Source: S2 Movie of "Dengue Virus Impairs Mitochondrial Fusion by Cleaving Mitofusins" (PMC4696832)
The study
The authors ask whether dengue virus (DENV) infection affects mitochondrial dynamics in human A549 lung carcinoma cells, and what the mitofusins MFN1 and MFN2, outer-membrane proteins that mediate tethering and fusion of mitochondria, do during infection.

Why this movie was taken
To follow mitochondria live while extra MFN1 is switched on, with and without infection. The A549+on/HA-MFN1 cells make HA-tagged MFN1 only when doxycycline (Dox) is added. They were mock-infected or infected with DENV serotype 2 (moi 10) for 36 h, stained with MitoTracker for 30 min, then given Dox. Left panel: mock-infected; right panel: DENV-infected; one representative cell for each, side by side. The grey signal is MitoTracker, which labels mitochondria; neither MFN1 nor virus is shown. Live imaging, one picture every 30 s after Dox, played at 30 fps. The file seems to show each picture about twice (653 frames). No clock or scale bar is visible in the supplied frames.

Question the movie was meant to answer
How do the shape and arrangement of mitochondria behave over time after MFN1 induction, and does this differ between mock- and DENV-infected cells?

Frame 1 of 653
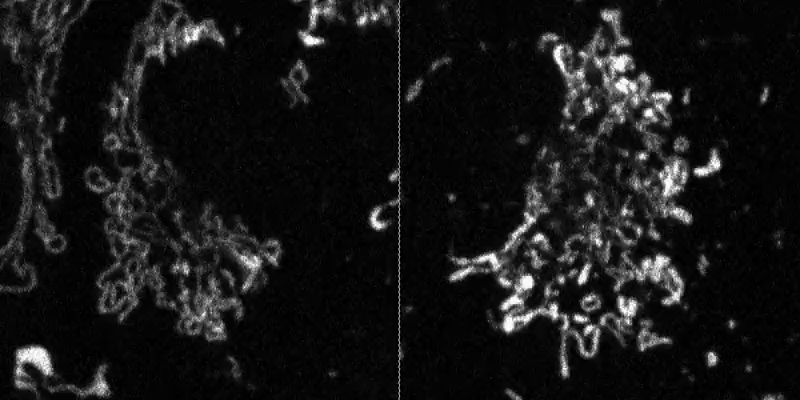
Mitochondria in these A549 cells form a network that is continually remodelled: DRP1 drives division, while MFN1 and MFN2 on the outer membranes tether neighbouring mitochondria and fuse them, and OPA1 then joins the inner membranes. Fusion lets mitochondria share contents, and the balance between fusion and division sets how long and connected they are. The two mitofusins are not interchangeable in infection: MFN1 supports antiviral signalling through MAVS and MFN2 helps keep the membrane potential (PMC13392929), while MFN2 is also reported to restrain such signalling (PMC10449736). The experiment raises MFN1 and asks whether the network responds differently after 36 h of infection.

This is effectively the baseline, because Dox must first drive transcription and translation before extra MFN1 can act. The mock-infected cell holds mostly long, looping, interconnected tubules that curve around a dark area, probably the nucleus, with some closed rings. The infected cell keeps some branched tubules at its lower margin, but many of its mitochondria are short rods, rings and compact clumps, with separate pieces lying outside the main mass. That suggests less fusion or more division, although some pieces may be tubules crossing the focal plane, and one cell per condition cannot establish an infection effect. The stronger MitoTracker signal in the infected cell is not safe evidence of higher membrane potential, since clumping and display scaling also affect it.

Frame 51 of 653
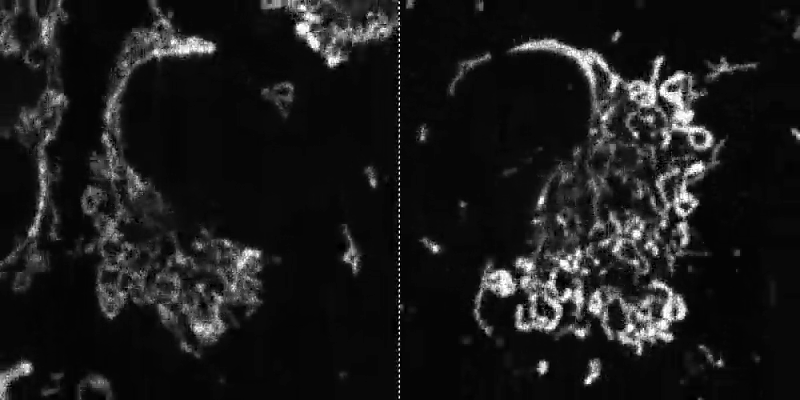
About 12 minutes after Dox, both cells are probably still remodelling mainly with the mitofusins they already had, since new MFN1 has barely had time to be made and reach the outer membrane. The infected cell changes more. From its upper end, mitochondria extend step by step into a long, thin arc around a dark area, probably the nucleus. The branched tubules at its lower corner persist for about 11 minutes, then fold into a compact clump within the last minute or so. Such directed movement probably reflects kinesin and dynein hauling mitochondria along microtubules, although a shift of the nucleus or cell could also reshape the mass. Its margin now carries more distinct loops and longer tubules, so the earlier suggestion of reduced fusion looks less secure: these mitochondria can still be elongated, and some short pieces may have been tubules cut by the focal plane.

The mock-infected cell keeps its overall layout, with its perinuclear strand drawn into a tighter bundle. Many of the separate rings in its lower cluster have crowded together, so fewer open spaces remain between tubules. Individual fusions cannot be resolved at this spacing and blur.

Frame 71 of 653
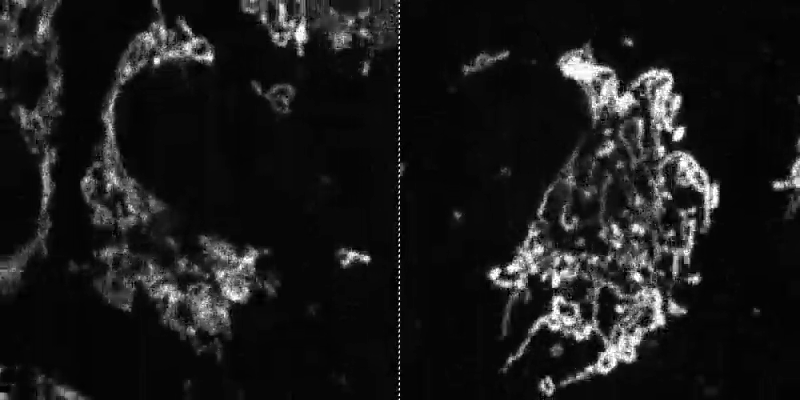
The infected cell is redeploying its mitochondria within about 5 minutes, and the movement can reverse. The thin arc around the presumed nucleus withdraws, with most of the shortening in the first 2 minutes, and ends as a dense clump. The separate mitochondrion on the far side stays nearby, so a moving nucleus is a less likely cause than pulling by motors or recoil after an attachment was lost.

At the opposite end, mitochondria first pack into clumps and coils, then send long tubules outward, one ending in a ring. Kinesin-driven pulling along microtubules could do this. The extra length may come from uncoiling rather than new fusion, and the thin bridges between clumps could be joins or overlaps. Infection has therefore not stopped transport or abolished elongated mitochondria.

The mock-infected cell keeps its perinuclear strand and lower cluster; the cluster's loops are less distinct, perhaps from focus. At roughly 17 minutes after Dox, little of this can confidently be credited to new MFN1.

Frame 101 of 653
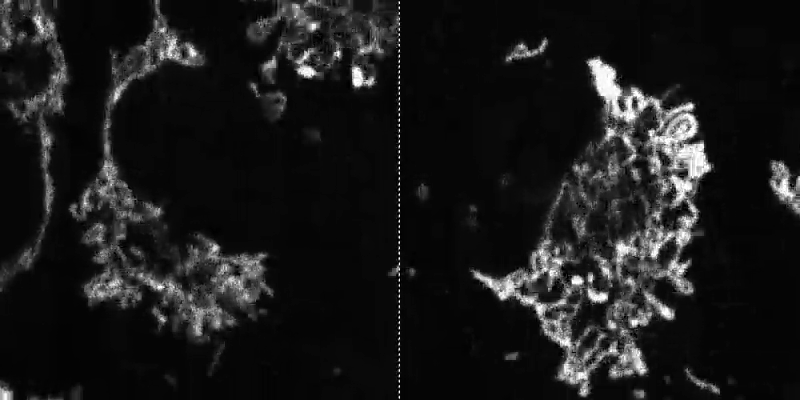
The infected cell is reorganising its mitochondria from clumps and outlying tubules into a more evenly spread mesh, over about 7 minutes. The long tubules at its lower end fold back against the mass within about 2 minutes, so that extension was as reversible as the earlier arc. Mitochondria there then coil into compact masses, and about 5 minutes into the interval they open into linked loops around dark spaces. The small central spots become fewer, while short tubules project from the far margin. Competing kinesin and dynein pulls could uncoil and spread existing tubules; fusion may add junctions, but overlap or a focus change could look alike. The persistent top clump and a nested coil beside it show that compaction is local.

The mock-infected cell changes more slowly: its perinuclear strand narrows as the mitochondria at its upper end spread into a small triangular mesh.

At about 25 minutes after Dox, new MFN1 might be starting to appear, but without a no-Dox cell this remodelling cannot be assigned to it.

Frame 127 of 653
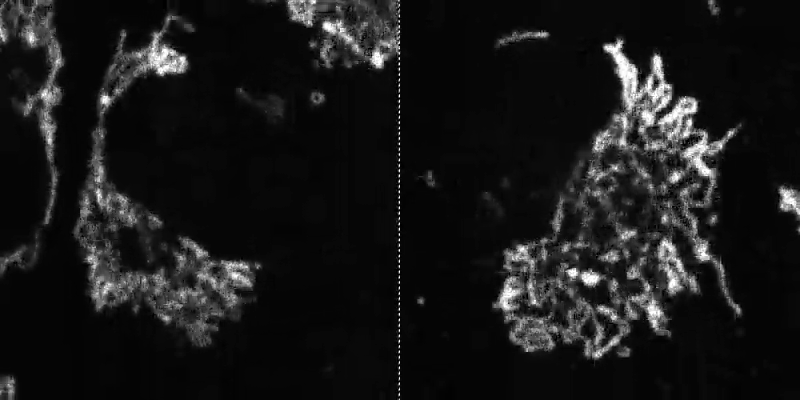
The infected cell is unpacking its clumps, showing that they were largely folded, bundled tubules and not fragments. Over about 6.5 minutes, the dense mass at its far margin first brightens and sends out short tips. Within roughly the next 2 to 3 minutes it opens into a row of narrow loops and fingers pointing outward. The long-lived top clump loosens later, tapering and then splitting into separate tubules. Kinesin pulling on the side of a tubule would draw it out bend-first, giving such hairpins, but buckled microtubules could shape them too. Unfolding alone could supply this length, so new fusion need not be involved.

Elsewhere the cell pulls back: thin tubules at the lower end come and go within a few minutes, and the mesh there gathers into a rounded mass of loops, while a long tubule newly runs down the far side.

The mock-infected cell keeps its layout, with its lower cluster slightly more compact and net-like. About 31 minutes after Dox, neither cell shows a clear, sustained gain in connectivity attributable to MFN1.

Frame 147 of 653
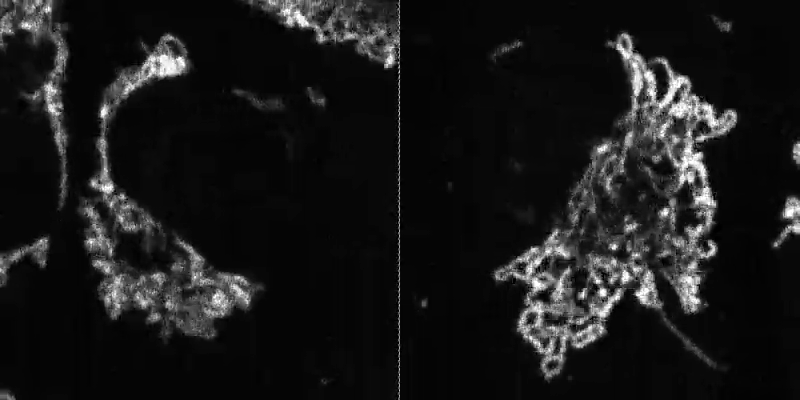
The infected cell puts its unpacked mitochondria through another cycle of packing and spreading, in about 5 minutes. The outward fingers along its far margin contract into a dense band within roughly 2 minutes, then reopen as a chain of loops. Its lower mass splits around a dark space that partly refills, while a stalk ending in a ring persists. As the earlier far-side tubule withdraws, a thinner one grows steadily from the cleft over about 3 minutes. In other cells, the kinesin KIF5B pulls such thin tubules from larger mitochondria (PMC7478960), and that is probable here. The terminal rings may be tight hairpins or tubules fused onto themselves; the images cannot decide.

The mock-infected cell draws its forked upper mesh back into one curved bundle. In a neighbouring mock-treated cell, a long strand loses its link to a lower piece, by division or by leaving focus. A slower trend now shows beneath these movements: the mock cell's mitochondria cover about 30% less area than at baseline and their tubules are harder to tell apart, while the infected cell's main mass covers as much as before. At about 36 minutes after Dox this is packing without a visible gain in length, early for new MFN1 to be its only cause.

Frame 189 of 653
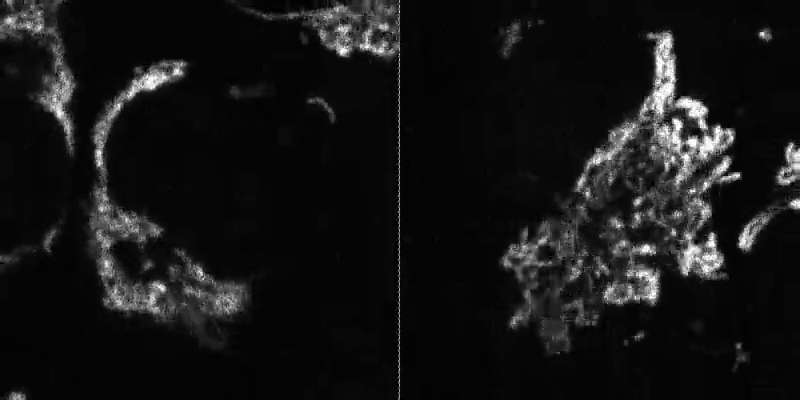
The infected cell is bundling its mitochondria at one end while repeatedly reshaping loops at the other, over about 10 minutes. The separate loops at its upper tip draw together into one straight, thick stalk, and tubules line up along the adjoining margin, probably by gathering onto a shared microtubule track. The thin tubule from the cleft persists for about 3.5 minutes, then disappears within the next 2. The lower mass opens into a chain of large linked rings that lasts several minutes; its final dim, broken look could be collapse, division or loss of focus, so it is weak evidence for fragmentation.

The mock-infected cell keeps condensing: its mitochondria lose about another quarter of their area and merge into thick, grainy bars in which few separate tubules can be seen. Its perinuclear strand smooths into a more even arc, while the inner rim of its lower cluster opens about 7 minutes in and stays open. A neighbouring mock-treated cell gains a long, thin tubule, so such extensions need not reflect infection. At about 47 minutes after Dox, extra MFN1 is plausible and could tether mitochondria side by side, but the condensation began earlier, and neither cell shows a steady gain in length or branching.

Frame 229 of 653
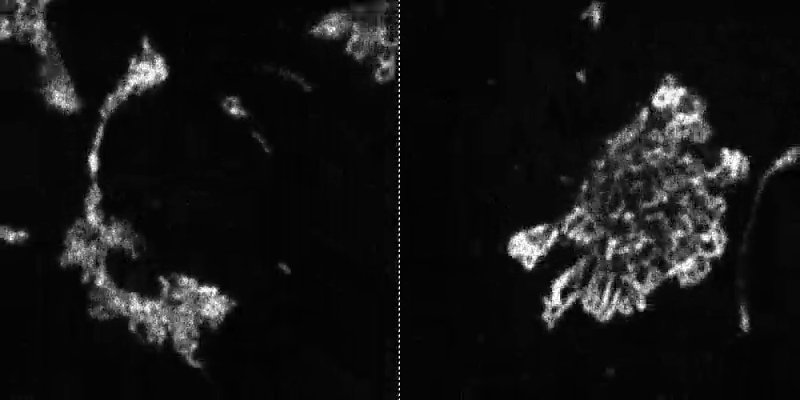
The infected cell gathers its mitochondria into a dense, evenly spread mesh over about 10 minutes. Its lower mass, dim and broken at the start, shows long coiled tubules within 2 minutes, so that look was probably focus or folding, not fragmentation. The top stalk shortens, briefly re-extends, then collapses into a knob that loosens into loops, while the margin ends with knobs on narrow necks and a row of parallel hairpins. Motors pulling tubules out bend-first, then losing grip, could produce both. The mesh could be an early gain in fusion as MFN1 accumulates, but a similar mesh came apart earlier, and overlap mimics junctions.

Beside it, probably in a neighbouring cell, a mitochondrion extends a long, thin tubule within 2 minutes and keeps it.

The mock-infected cell thins the middle of its perinuclear strand to a beaded neck as the upper end broadens and the lower cluster grows a tapering tail. The neck could reflect stretching or division sites; no lasting break is visible. At about 57 minutes after Dox, neither cell shows a sustained MFN1 effect.

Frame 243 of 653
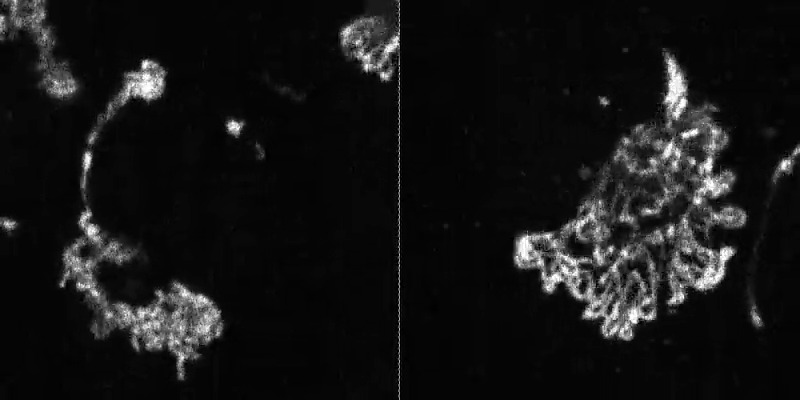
The infected cell opens its dense mesh again within about 3.5 minutes, so that mesh was more likely dense packing than a lasting gain in fusion. A separate finger at its lower margin first balls up into a knob, then joins a chain of loops as gaps open behind it. By the end, much of the lower mass has become a fan of long hairpins radiating outward, while the far-margin knob loosens into rounded loops. Coordinated outward motor pulling on folded tubules probably does this.

At the upper tip, a slender outlying mitochondrion comes to lie just beyond the knob, then is no longer separate as the knob draws out into a stalk. This could be tethering and fusion, but overlap or loss of focus fits too.

The mock-infected cell keeps its perinuclear neck continuous, but the neck grows fainter, with dim stretches that come and go on either side of a bright bead. Thinning by stretch, bundled tubules sliding past each other and preparation for division would all look like this. Its lower tail shortens to a stub and the cluster rounds up. About an hour after Dox, an MFN1 effect is still not separable from transport.

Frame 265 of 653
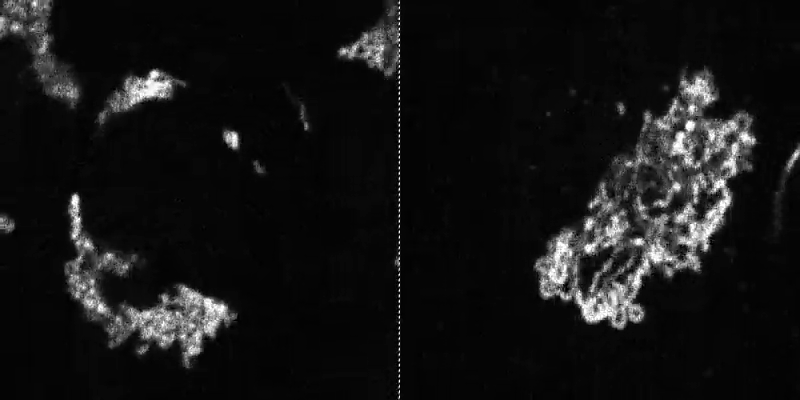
The mock-infected cell now separates its two mitochondrial groups: the thin perinuclear neck fades and opens about 2 minutes into this 5.5-minute interval, beside the bright bead, and the gap widens as the upper part shortens toward its cluster while a short stalk remains below. A faint bridge lingers for about a minute before it is lost. Both ends persist and move apart, favouring DRP1-driven division or sliding apart of bundled tubules over focus loss, though a very thin link could go undetected.

Beside the infected cell, the long tubule also loses its middle, and its tip moves away before disappearing, so strand separation is not specific to either condition.

The infected cell pulls its hairpin fan inward and folds the far-margin knob into coiled loops, leaving a compact, elongated mass. Bright beads appear at its upper end, then become fewer; they could be short divided pieces, local swellings or tubules seen end-on. The upper stalk thins to a narrow neck, then shortens back into the mass. At about 66 minutes, extra MFN1, if present, has produced no lasting gain in connectivity.

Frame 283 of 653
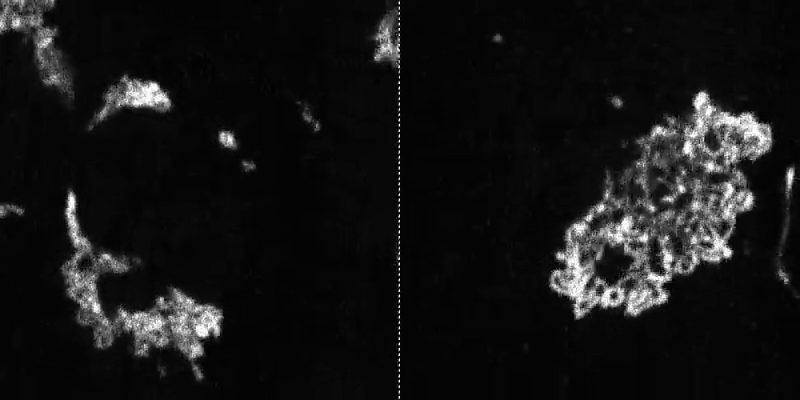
The infected cell clears a mitochondria-free pocket in its lower mass over about 4.5 minutes. The tubules crossing that area are displaced within roughly 2 minutes, and linked loops and hairpins gather around a dark space that then persists. Motor pulling toward the rim could open it, but a vacuole or other unlabelled organelle pushing in would look the same. At the upper end, a hairpin finger lengthens and then folds into a broad looped knob within about 2 minutes. The bright beads there give way to loops, which makes lasting fragments less likely, while faint curled tubules in the centre hold their place, so the rearrangement is mainly peripheral.

The mock-infected cell keeps its two groups apart, supporting real separation over a brief focus loss. The tapered ends still face each other across a slightly narrower gap without rejoining.

At about 70 minutes, neither cell shows a lasting gain in connectivity that would reveal an MFN1 effect.

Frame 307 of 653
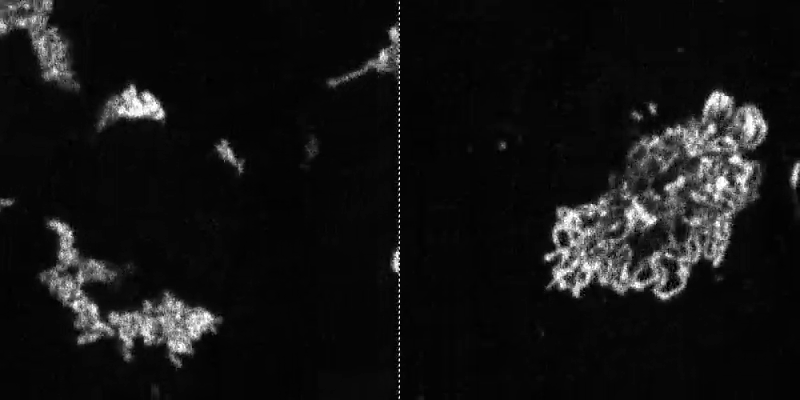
The infected cell fills in its mitochondria-free pocket over about 6 minutes. Tubules cross the space within the first minute, then radially aligned loops and hairpins occupy it while smaller gaps open elsewhere. That makes a stable vacuole less likely and favours shifting motor pulls on folded tubules. One long hairpin projects from the lower margin by about 5 minutes, then shortens and widens into a loop, as if pulling had eased. At the upper end, the broad knob resolves into two coiled lobes separated by a cleft.

The mock-infected cell widens the gap between its groups as the upper tail retracts and the lower stalk bends and shortens, which strengthens the case for real separation. Two small outlying mitochondria look joined within about a minute and stay so, a candidate tethering or fusion event, although the link could have come into focus. A neighbouring mock-treated cell extends a long, thin tubule within about 2 minutes, then partly withdraws it.

At about 76 minutes, one possible join is not evidence of an MFN1-driven gain in connectivity.

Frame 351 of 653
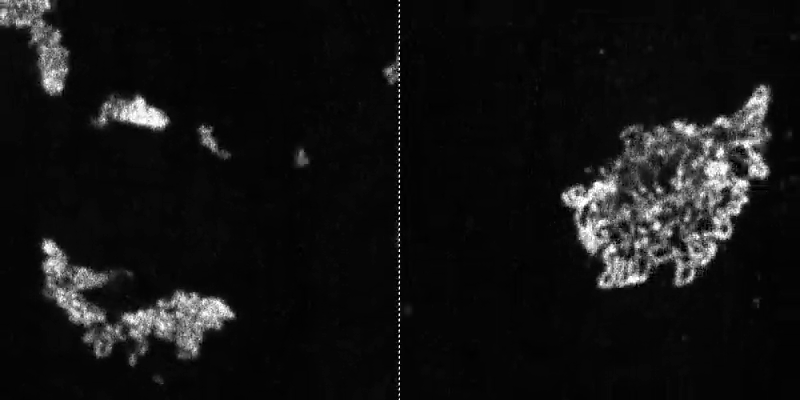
The infected cell keeps cycling its mitochondria between loops and bundles over about 11 minutes, and ends with a rounder, more compact mass. The two lobes at its upper end unfold within about 4 minutes into broad loops with a pointed tip, regroup, then draw out into a tapering, bundled finger. Meanwhile a wavy tubule at the lower margin folds away within 2 minutes, and late in the interval a row of parallel hairpins forms there, only partly surviving as that end pulls inward. This again fits motor pulling on folded tubules. The centre now looks more beaded, which could mean short divided pieces or tubules seen end-on.

The mock-infected cell keeps its two groups apart, with the lower stalk shorter and blunter, so extra MFN1, if present, has not rejoined them. Its small joined mitochondrion bends and shifts toward the upper group as one piece, supporting a real attachment. The neighbour's long tubule withdraws. At about 87 minutes, a lasting rise in connectivity is still not evident in either cell.

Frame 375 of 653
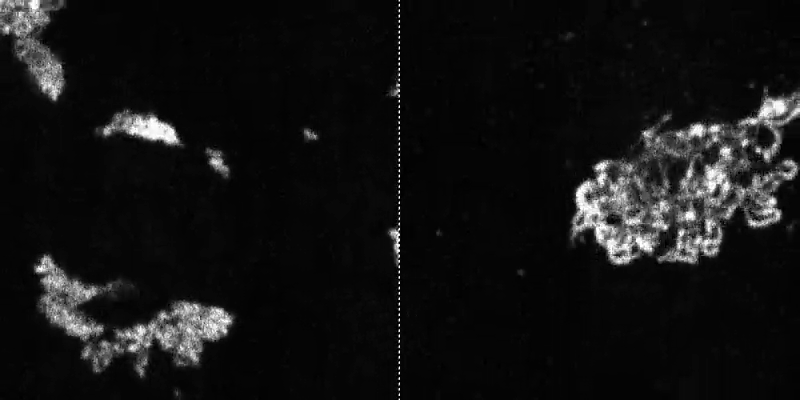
The infected cell stretches its mitochondrial mass toward the upper end over about 6 minutes while the opposite lower margin draws inward. The upper finger first thickens, then opens within about 4 minutes into paired loops that swing outward, and ends as a bright knob with fine tips beside a ring. Microtubule motors probably pull this end out, but spreading or movement of the whole cell could also carry it, and it now reaches the edge of the field. At the lower margin, hairpins round into rings within a minute, pack into a clump, then send out a thin tail that is gone a minute later. The beaded centre opens into slender tubules crossing dark gaps, which weakens my earlier suggestion of division there.

The mock-infected cell keeps its groups separate; its upper group lengthens slightly toward the small outlying mitochondrion without joining it.

At about 93 minutes, infection has not stopped vigorous remodelling, and neither cell shows a sustained gain in connectivity attributable to MFN1.

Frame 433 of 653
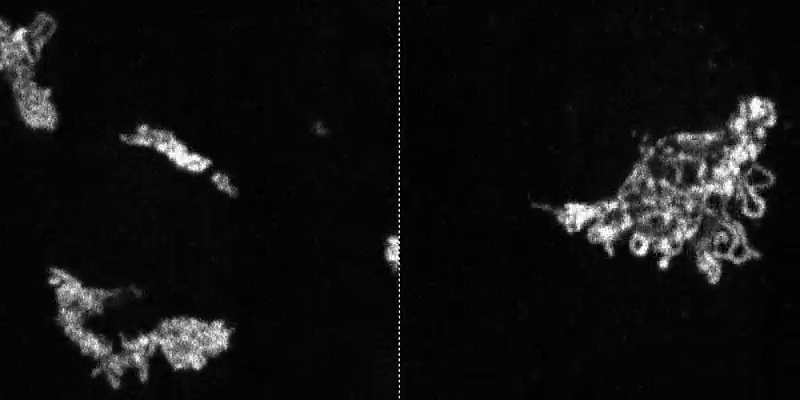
The infected cell reshapes its mitochondrial mass into a form with two drawn-out ends over about 14.5 minutes. At the end opposite the upper knob, loops pack into a dense margin within about 5 minutes, send out a brief thin tail, and gather into a blunt knob by about 7. From about 10 minutes the knob unpacks and a thin tail extends again, this time repeatedly. Outward motor pulling on a bundle, with the grip lost in between, probably does this. Meanwhile the upper end retreats from the field edge and finishes as a beaded, knobbed stalk.

Along the lower margin, a hooked tubule gives way within about 3 minutes to a continuous arc around a dark space, but the arc breaks into separate loops 2 to 3 minutes later. It could be brief fusion followed by division, or merely overlap. Slender tubules spanning the centre persist, so remodelling remains mainly peripheral.

The mock-infected cell brings its upper group and the small outlying mitochondrion close, lets them drift apart, then closes up again in the last minute, without joining; one lobe of its lower cluster rounds up. At about 108 minutes, this coming and going without a lasting join still gives no clear MFN1 effect.

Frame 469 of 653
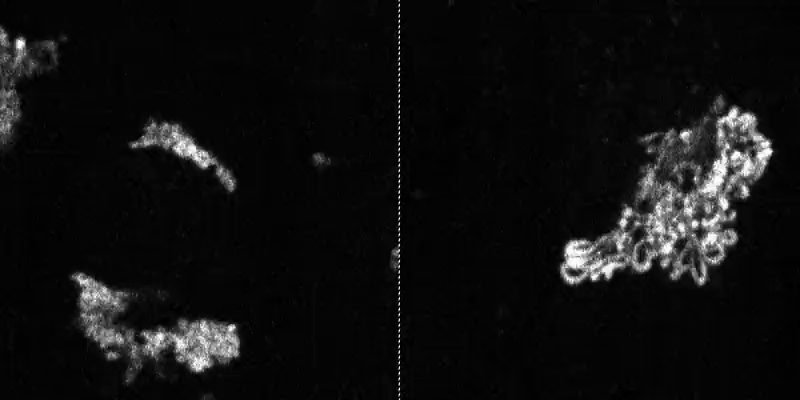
The infected cell repeatedly extends and withdraws the mitochondria at its drawn-out lower end over about 9 minutes. The thin tail packs into a knob within 1.5 minutes, re-extends, curls and packs again, then sends out another brief tail before ending as a cluster of hairpin loops. Motors probably pull on the same folded tubules and then lose grip, since length is returned each time. Hairpins along the lower margin also round into rings and reopen, while the upper knob spreads into a broad looped mass. A small central arch around a dark space stays recognisable throughout, so movement is still strongest at the periphery, where tubules are least crowded.

The mock-infected cell brings its upper group and the small outlying mitochondrion together twice. They first meet, linked by only a dim bridge, for about 3 minutes early in the interval, then a clear gap reopens by about 6 minutes. In the last 2 minutes they come into contact again. Tethering that lets go before fusion would fit the first meeting, as would chance overlap. MFN1 or the cell's own mitofusins could hold the second, but its persistence is untested. At about 117 minutes, this is a candidate join, not yet a gain in connectivity.

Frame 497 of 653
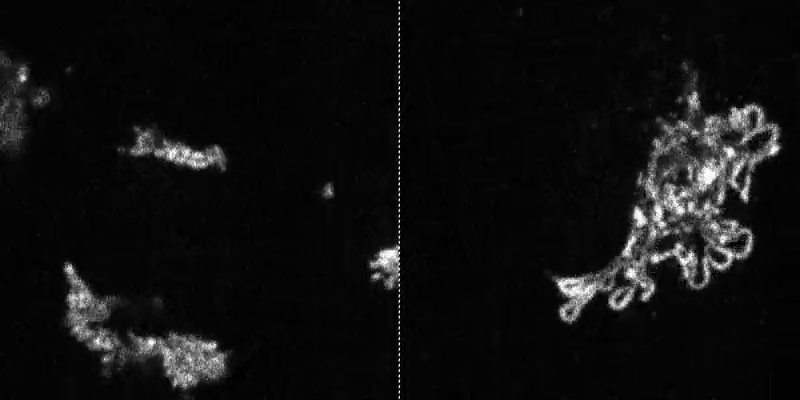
The mock-infected cell keeps its candidate join for about 7 minutes. The narrow constriction between the upper group and the formerly separate small mitochondrion is still visible in the first minute, then fills in. The two swing together into a flatter bar with a hooked end, so lasting attachment is now more likely than chance overlap. MFN1 could have tethered or fused them, but existing mitofusins could too, and the lower cluster remains separate.

The infected cell opens its peripheral mitochondria further. Loops at its drawn-out lower end lengthen into a fan of hairpins within about 3.5 minutes, then close into a narrow bundle that reopens at its tip. Loops along the adjoining margin widen like petals as a dark space clears behind them. Two thin tubules grow from the upper side, then converge into a faint stalk, perhaps on merging microtubule tracks. The small central arch persists.

At about 124 minutes, one durable join is not yet a network-wide MFN1 effect.

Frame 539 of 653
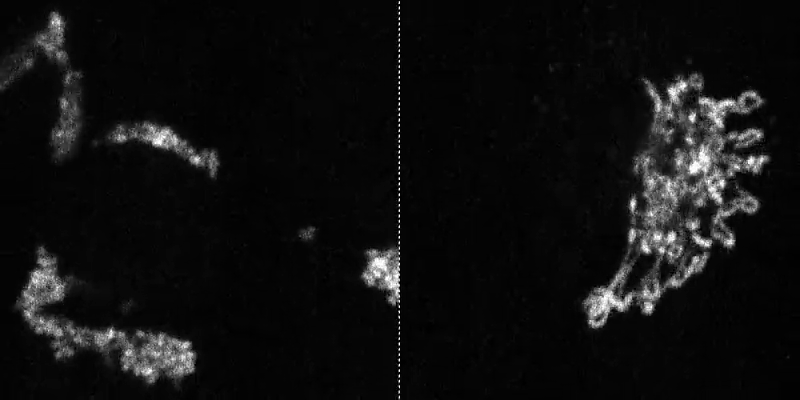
The infected cell replaces broad peripheral loops with narrower, outward-pointing fingers over about 10.5 minutes. The petals on its far side pull in and pack together during the first 5 minutes. Within the next 2, parallel hairpins emerge there, and several persist to the end. Their spacing and alignment suggest that motors are pulling folded tubules out along separate, radially arranged microtubules. Meanwhile the fan at the lower end narrows to a dense dart, collapses into loops, then extends again as a looped tip on paired strands. The central arch, stable until now, blurs into the dense mass, through crowding or focus.

The mock-infected cell keeps its joined upper mitochondria together, bending as one smooth arc; about 17 minutes of apparent continuity makes real attachment more convincing. Its lower cluster stretches along a narrow neck but remains separate. Mitochondria at the field edge, probably in a neighbouring cell, advance as a forked strand without joining the arc.

At about 134 minutes, the durable join remains local, so an MFN1-driven rise in connectivity is still unproven.

